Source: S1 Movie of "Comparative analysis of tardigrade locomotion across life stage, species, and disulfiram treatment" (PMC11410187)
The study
The authors film single tardigrades roaming freely on agarose-coated dishes under water, and write open-source Python scripts to measure their path, speed, turning, individual leg steps and coordination between legs.

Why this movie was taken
It illustrates the automated tracking of size, speed and direction. It appears to show one untreated adult Hypsibius exemplaris (the caption does not name the animal), filmed in transmitted light with a 10X objective on an inverted microscope, at 33 frames per second, with a stationary background. No fluorescent marker is used. The coloured line is added by software and marks the tracked position of the body centre; its colour, like that of the clock, runs from dark blue to yellow and seems to encode time. The clock at top left is presumably in seconds (0.030 to 15.182). The inset at right appears to be the same animal, enlarged or cropped and rotated to a fixed upright orientation; the paper does not explain it. The scripts can also call stops (0.03 body lengths or less in 0.3 s) and turns (28° or more in 0.3 s). No scale bar; adults average about 250 µm long.

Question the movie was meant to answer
How does a freely moving tardigrade travel across the dish over time, in path, speed and direction, and can software follow it?

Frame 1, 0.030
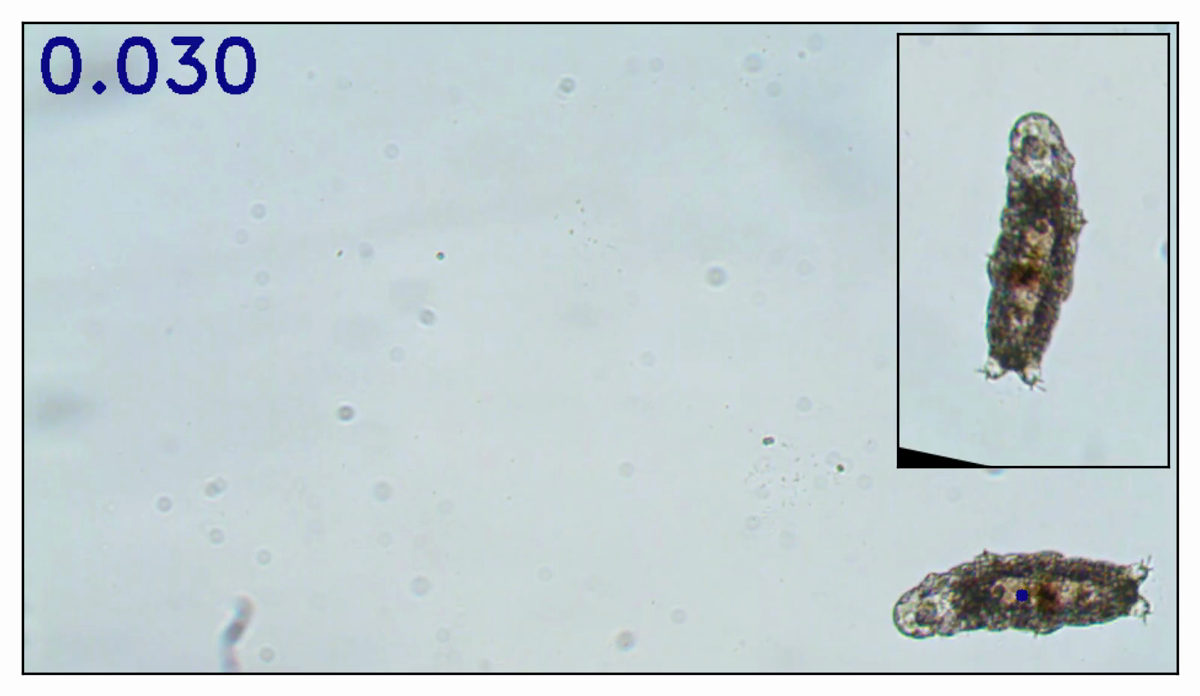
A tardigrade is a walking animal about a quarter of a millimetre long, built around a fluid-filled body cavity that keeps its cuticle taut. Muscles made of single or few cells pull on that cuticle to bend the trunk and swing eight stubby, clawed legs, under the control of a brain and a chain of four ventral ganglia, one per leg pair. In other work, steps in walking panarthropods usually pass from rear to front along each side, and this species follows the same leg-coordination rules [PMC8427173], while its hind pair is thought mainly to grasp [PMC6837179]. This experiment asks how those steps add up to a path, a speed and a heading when nothing directs the animal.

The animal is hydrated and extended, not contracted into a tun. Its blunt head faces open agarose, and the clear head probably shows the muscular pharynx as a rounded body. Behind it, dense storage cells and gut contents darken the trunk, with the darkest mid-body patch probably being food. The hind legs splay with claws spread, and a few claw tips show along the flanks, while most walking legs are hidden by the body. The front end bends slightly to the animal's left, perhaps the start of steering, but one frame cannot show whether it is walking. Left and right are named as if looking onto its back; a view from below would swap them.

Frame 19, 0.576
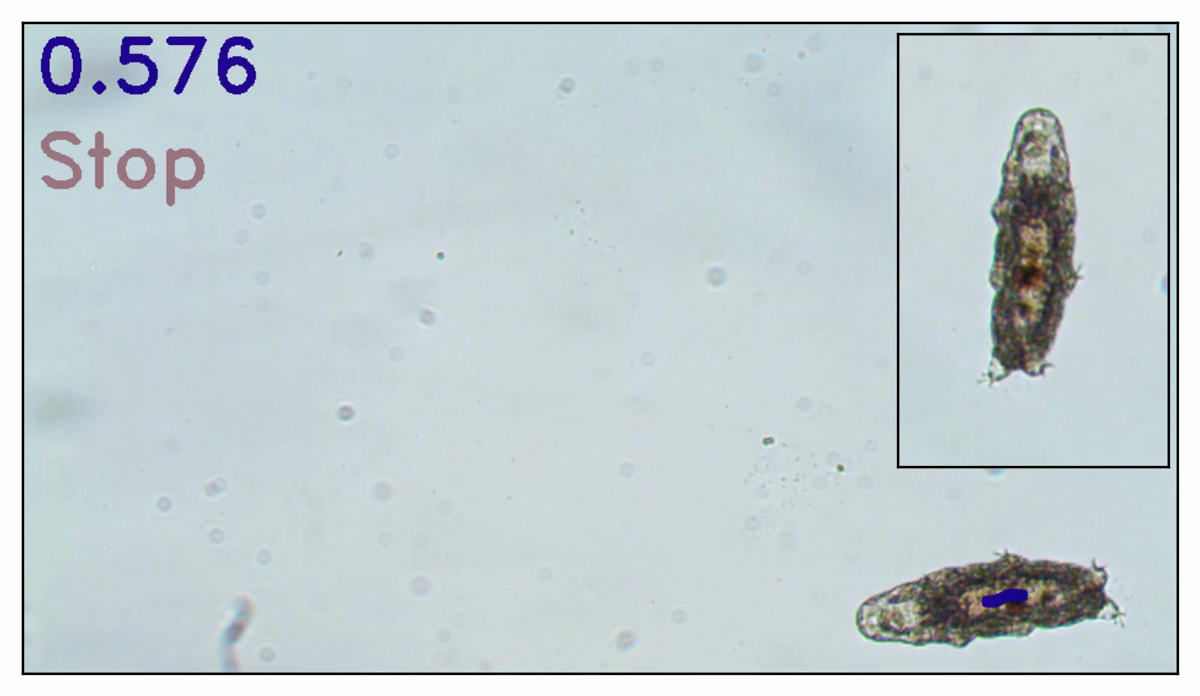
The tardigrade crawls slowly, hesitates, then surges ahead. Its body centre barely advances between about 0.2 and 0.4 s, then gains most of its roughly one-eighth body length in a surge that peaks near 0.45 s. This lull is brief, and the "Stop" label, which starts to appear at about 0.2 s, keeps strengthening while the animal moves, so it does not seem to mark this hesitation.

The pause does not mean the legs are still. One hind leg, on the outside of the body's bend, is stretched backward during the slow phase and is drawn in against the rump at about 0.42 s, just as the surge comes; the opposite hind leg then trails with claws spread. This alternation fits a leg that holds the substrate, releases and is reset while its partner stays planted, though claw contact cannot be seen. Meanwhile the trunk straightens and the head reaches forward and tapers. Trunk muscles pulling against the pressurised body fluid probably cause this, while the mostly hidden front legs probably provide most of the pull. The earlier bend has become only a slight change in body direction, with no turn called.

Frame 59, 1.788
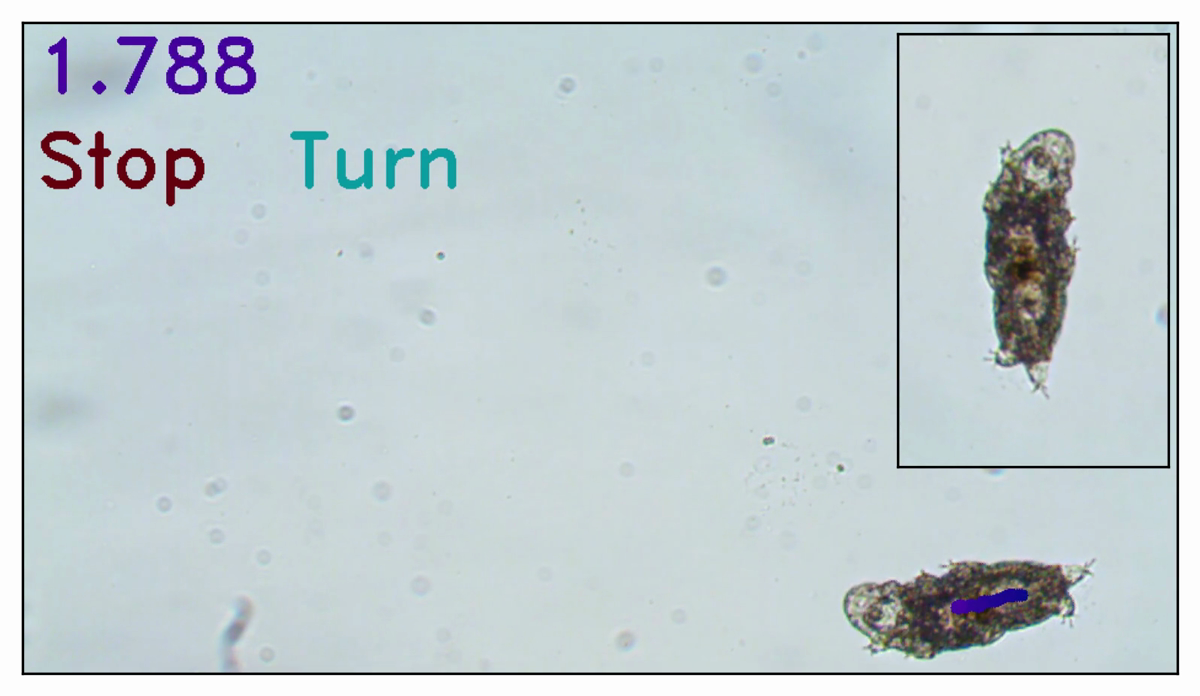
The tardigrade moves forward, stops and, without leaving the spot, swings its head the opposite way. Its body centre makes one more surge at about 1.0 s, then moves less than 1% of a body length between about 1.2 and 1.5 s, so this is a real stop; the "Stop" label fades in ahead of it and reaches full strength at about 1.1 s. Only after about 1.5 s does the front end bend toward the animal's right, reversing its earlier leftward reach, while the trunk behind keeps nearly the same direction. The body shortens slightly and a clawed front leg emerges on the outside of the bend. Right-side trunk muscles probably contract against the pressurised fluid, while the outer front leg pushes or is simply exposed.

The hind legs support the hold-and-release idea. The left releases and is drawn in at about 1.0 s, together with the surge, while the right hind claws stay almost in place as the rump moves ahead, stretching that leg into a probable anchor for the turn. Whether the animal is sampling or committing to a new heading is unclear.

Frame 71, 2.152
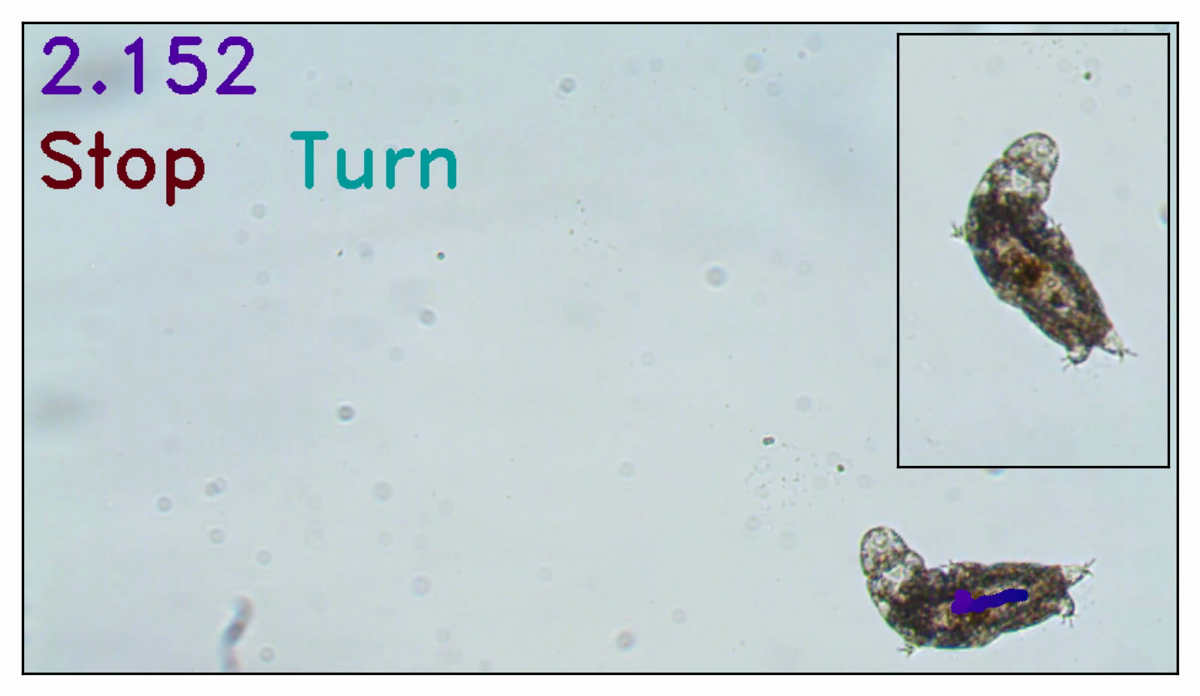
The tardigrade turns its reach into a sharp bend on the spot, aiming its head well to its right, at a steep angle to the trunk, while the rear stays put. The swing is fastest at about 1.85 s and mostly over by about 2.0 s. After that the head narrows and lengthens along its new direction. Right-side trunk muscles probably shorten and crease the inner flank, while left-side muscles yield and body fluid helps push the head out again.

Both sets of hind claws and the mid-body claws on the inner, right flank keep their places on the agarose, which strengthens the case for a rear anchor, although grip itself is not visible. The rump's apparent swing in the inset comes from image rotation. On the outside of the bend, the front leg's claws disappear from view just as the head snaps round, and the claws of the next leg back then show and stay nearly fixed. The front leg probably let go while the leg behind it held as a brace.

Stop and Turn therefore fit together: the body centre shifts only slightly, largely through the change in shape, and the "Turn" label reaches full strength during the swing. The deep bend looks more like reorienting than a brief sample, but no step along the new heading has followed yet.

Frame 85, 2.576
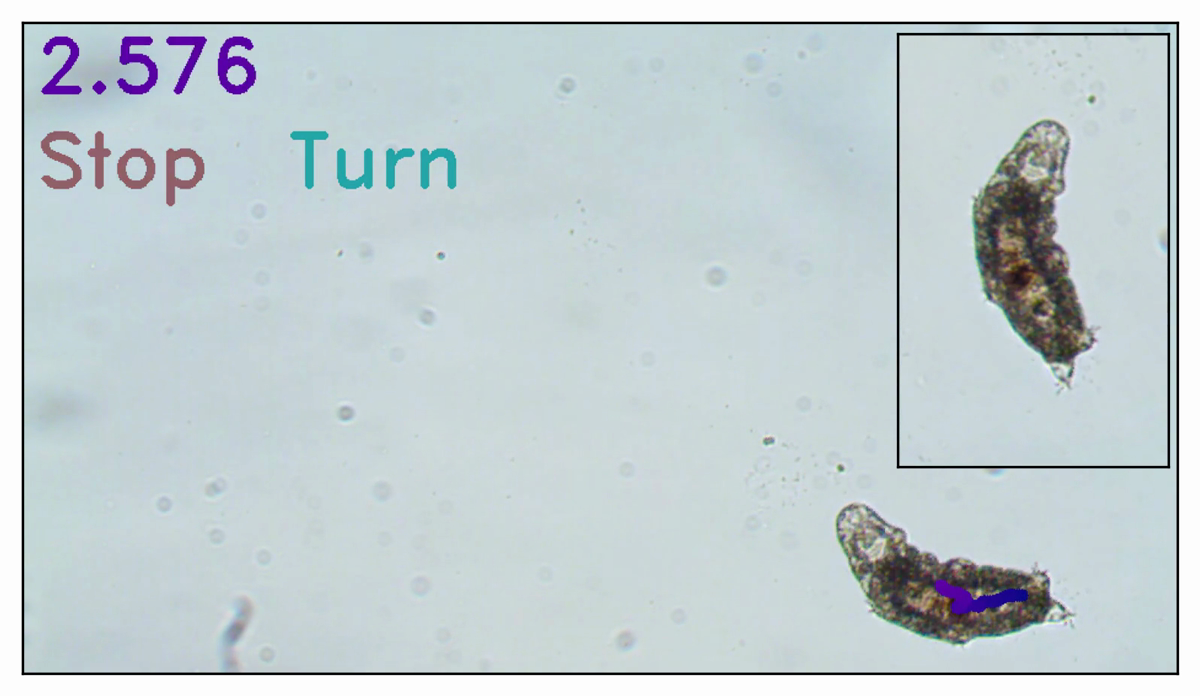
The tardigrade now commits to the turn, and its trunk begins to follow the head. After holding nearly still until about 2.3 s, its body centre moves forward and toward its right by roughly a tenth of a body length. The sharp bend opens into a shallower curve running through more of the trunk, so the "Stop" fading on screen belongs to a pause that has ended. This favours reorienting over sampling.

The hind legs swap roles as the advance starts. The right hind leg, stretched backward until then, blurs with fast movement at about 2.3 s and is drawn in against the rump by 2.36 s. The left hind claws stay almost in place while the rump moves away, stretching that leg in turn. The right leg's release probably frees the rear while the left provides the grip.

Front claws appear briefly on the inside of the bend near 2.5 s, perhaps a step along the new heading. Front-leg pull and relaxing right-side trunk muscles probably both help open the bend.

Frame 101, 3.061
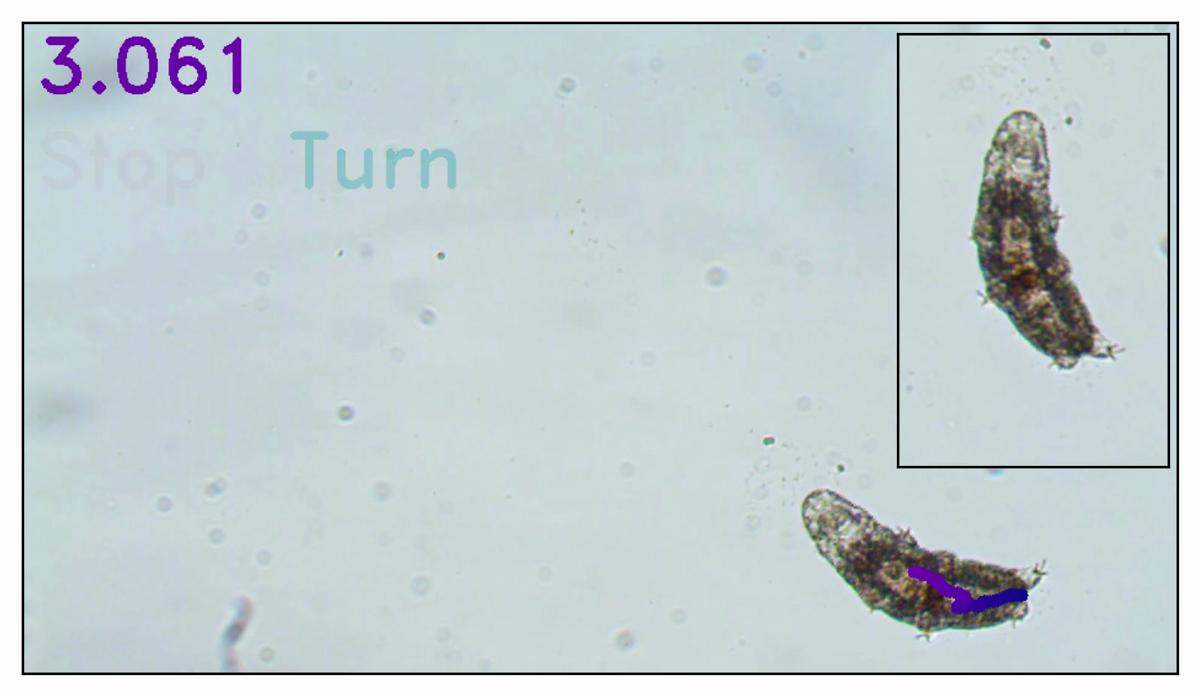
The tardigrade now walks along its new heading, slowly at first and then in a surge. Its body centre nearly stalls at about 2.75 s, then moves quickly from about 2.85 s, gaining roughly 12% of a body length overall in a nearly straight path about 40° from its earlier track. The fading "Turn" label therefore refers to a completed change of course, and the stop-and-bend was reorientation. The trunk keeps straightening, but the rear still lags behind the head's direction, so the body turns progressively from front to back.

The hind legs swap roles again. The left claws trail in place until about 2.82 s, then that leg is drawn against the rump as the surge begins, while the right claws hold position and the right leg stretches as the body moves away. This third alternation strengthens the case for hold-and-release gripping, probably timed by left–right coupling in the hindmost ganglion.

Farther forward, claws on both flanks stay nearly fixed from about 2.9 s as the trunk slides past, consistent with planted walking legs pushing the body forward.

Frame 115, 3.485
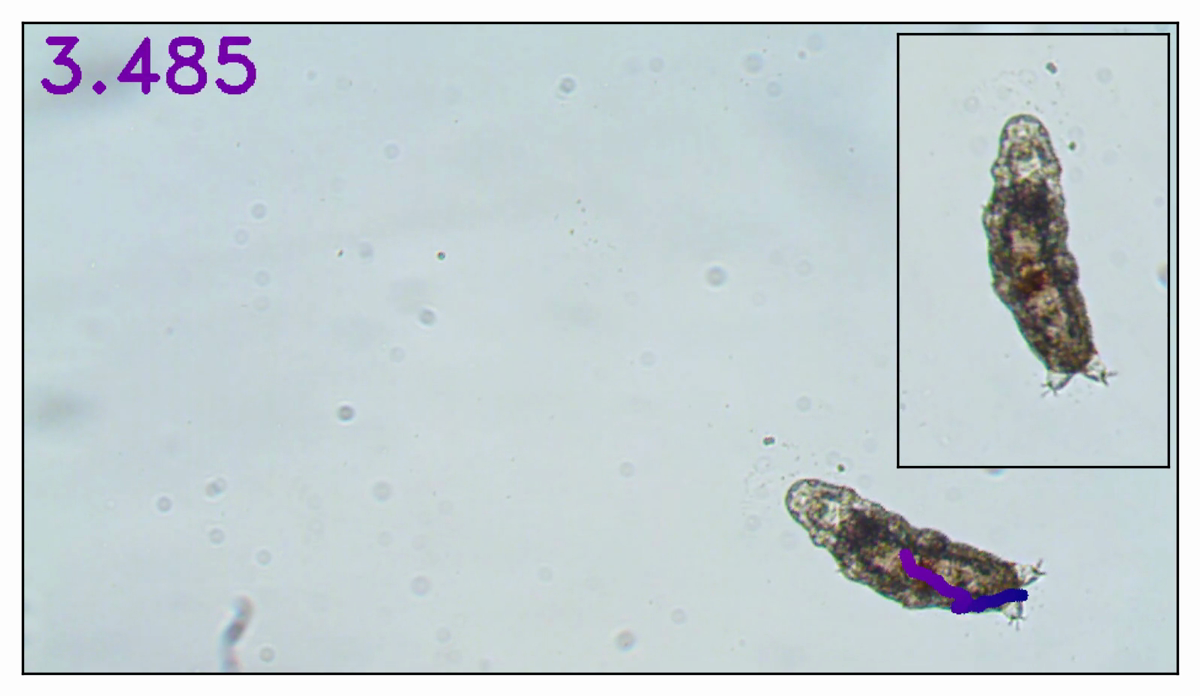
The tardigrade slows after its surge, then straightens its trunk and brings its rear half closer to the new heading. Its body centre hardly moves between about 3.12 and 3.33 s, then shifts quickly toward its right. Most of that displacement is mid-body moving sideways as the bend flattens, while the head gains only a little ground, so it should not all be read as walking speed.

Claws on the outer, left flank hold their place until 3.33 s and are gone by 3.42 s, just as the trunk straightens. That leg was probably a brace whose release let right-side muscles relax and body fluid restore the straight shape. On the right flank, claws vanish early and a rounded leg later bulges out, perhaps in mid-swing.

The left hind leg shows spread claws again from about 3.2 s while the right claws remain in place. The hind pair's holds therefore probably overlap, so its alternation is not a strict one-for-one swap.

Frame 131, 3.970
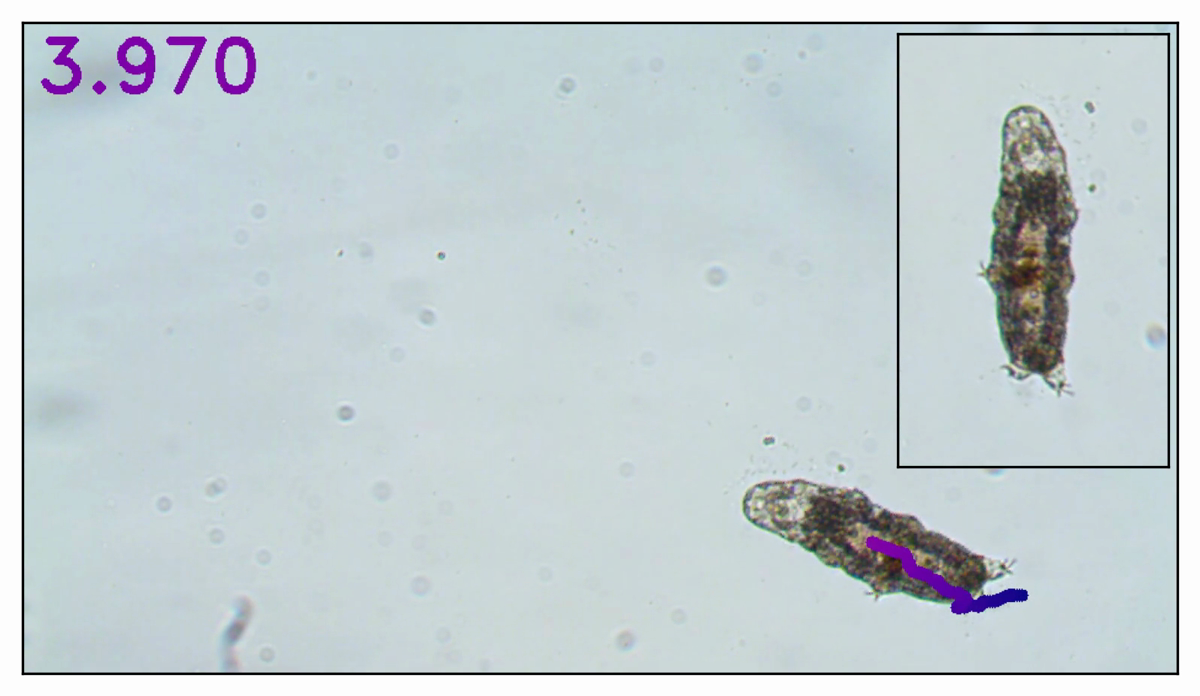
The tardigrade settles into steady walking with its trunk nearly straight, so the rear has finally fallen in line with the front and the turn is complete along the whole body. Its centre gains roughly an eighth of a body length without a clear pause, and most of this is now real forward travel.

The hind legs alternate again. The right claws move forward until about 3.73 s and then stay put, while the left leg trails stretched until about 3.82 s and is drawn in by 3.88 s. The left leg apparently lets go only once the right has replanted, supporting overlapping holds.

On the left flank, mid-body claws appear near 3.73 s and stay fixed as the trunk slides past, as a planted leg would. If this is the leg that vanished by 3.42 s, its swing took about 0.3 s.

After about 3.82 s the head tips slightly to the animal's left, perhaps a small course correction by left-side trunk muscles.

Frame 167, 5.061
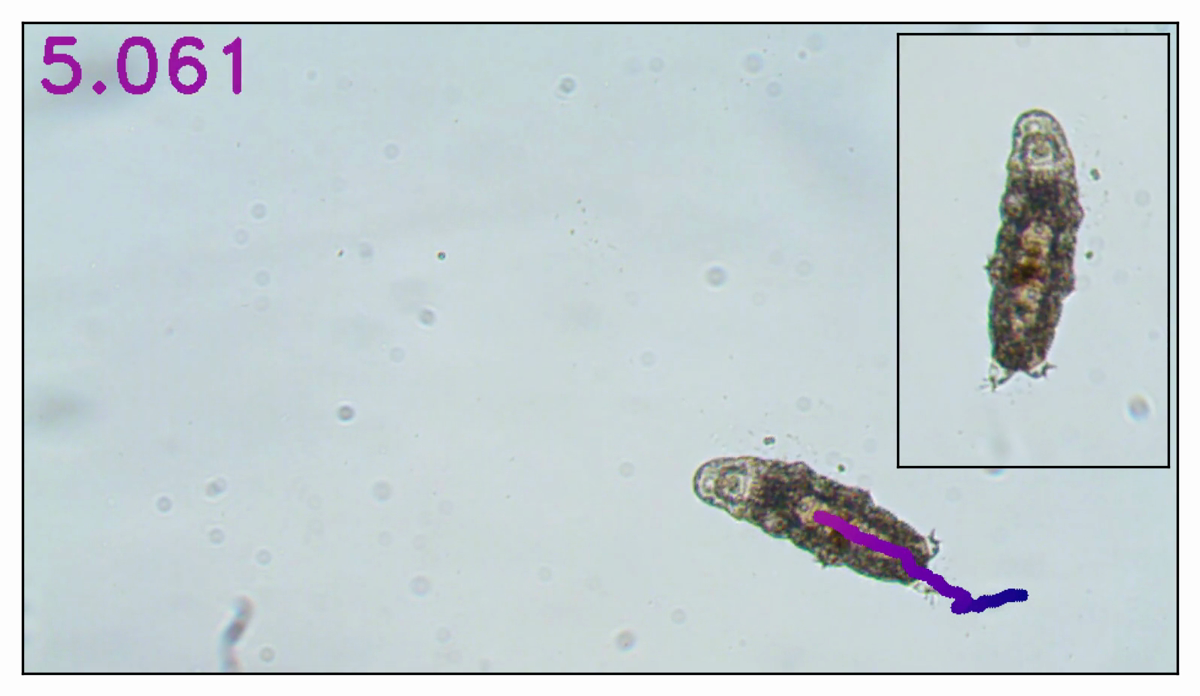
The tardigrade holds a regular walking rhythm, covering about a fifth of a body length in 1.1 s without stopping or turning. Its body centre advances in pulses: about 5% of body length each during 4.15–4.33, 4.52–4.70 and 4.88–5.06 s, but only about 2% in the intervals between them.

Each larger advance coincides with a hind-leg swap. The right leg stretches behind and is drawn in, then the left, then the right again, so each leg cycles in roughly 0.7 s and the pair works half a cycle apart. Rhythmic, coupled motor circuits in the ventral ganglia probably set this timing. Hind-leg release may free the rump to move, or both may follow front-leg pulls that are mostly hidden beneath the body.

The head swings slightly to the animal's right by 4.33 s, then back to its left, while the path stays nearly straight. Such small reaches therefore need not commit the body to a new course. A rounded structure, probably the pharynx, is now clear in the head, but no pumping can be resolved.

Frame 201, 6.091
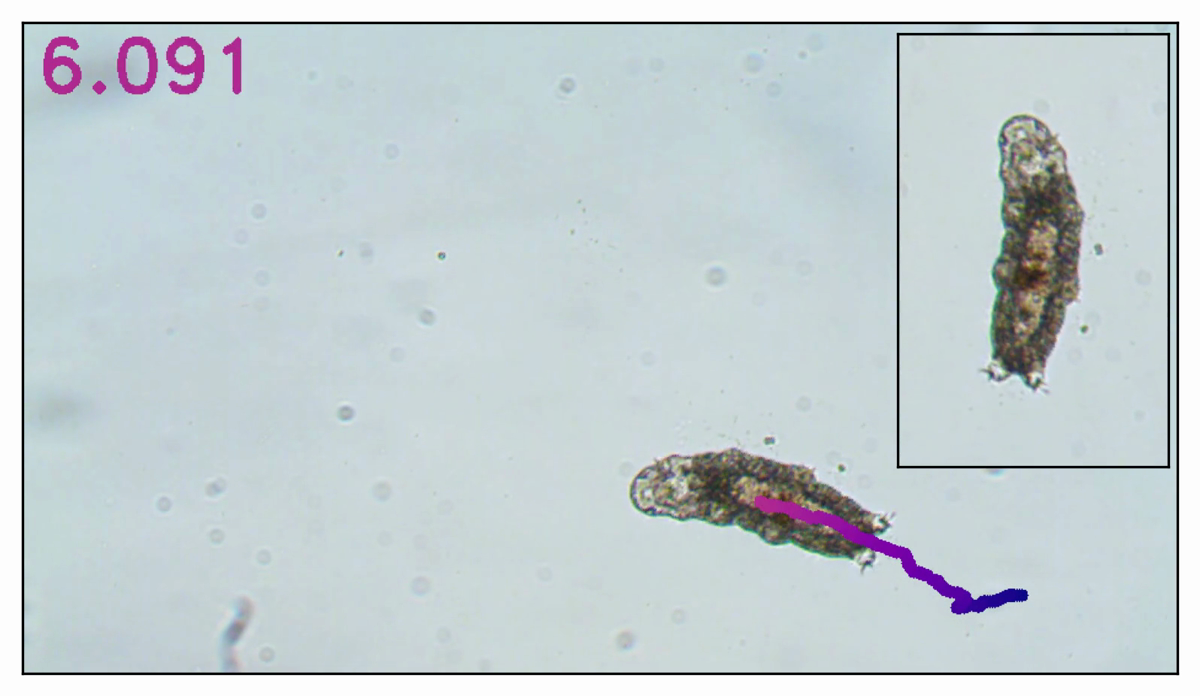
The tardigrade keeps its walking rhythm while steering gently to its left, curving its course without stopping. It gains about a quarter of a body length in 1.03 s, slightly faster than before. Larger advances of about 5% at 5.24–5.39, 5.58–5.76 and 5.91–6.09 s continue the earlier series, with 2–3% gains between them.

Each pulse again accompanies a hind-leg swap: left, right, then left. The right claws stay almost in place from 5.06 to 5.58 s as the trunk moves on, then that leg is drawn in by 5.76 s. Each hold therefore outlasts half of the roughly 0.7 s cycle, so the holds overlap, probably keeping the rear attached throughout.

The path veers about 10° left, too gradually to count as a turn, and by 6.09 s the head bends farther left. Left-side trunk muscles probably shorten while the leg rhythm continues, suggesting that steering can be added to walking. The earlier leftward reach may therefore have begun a slow course change after all.

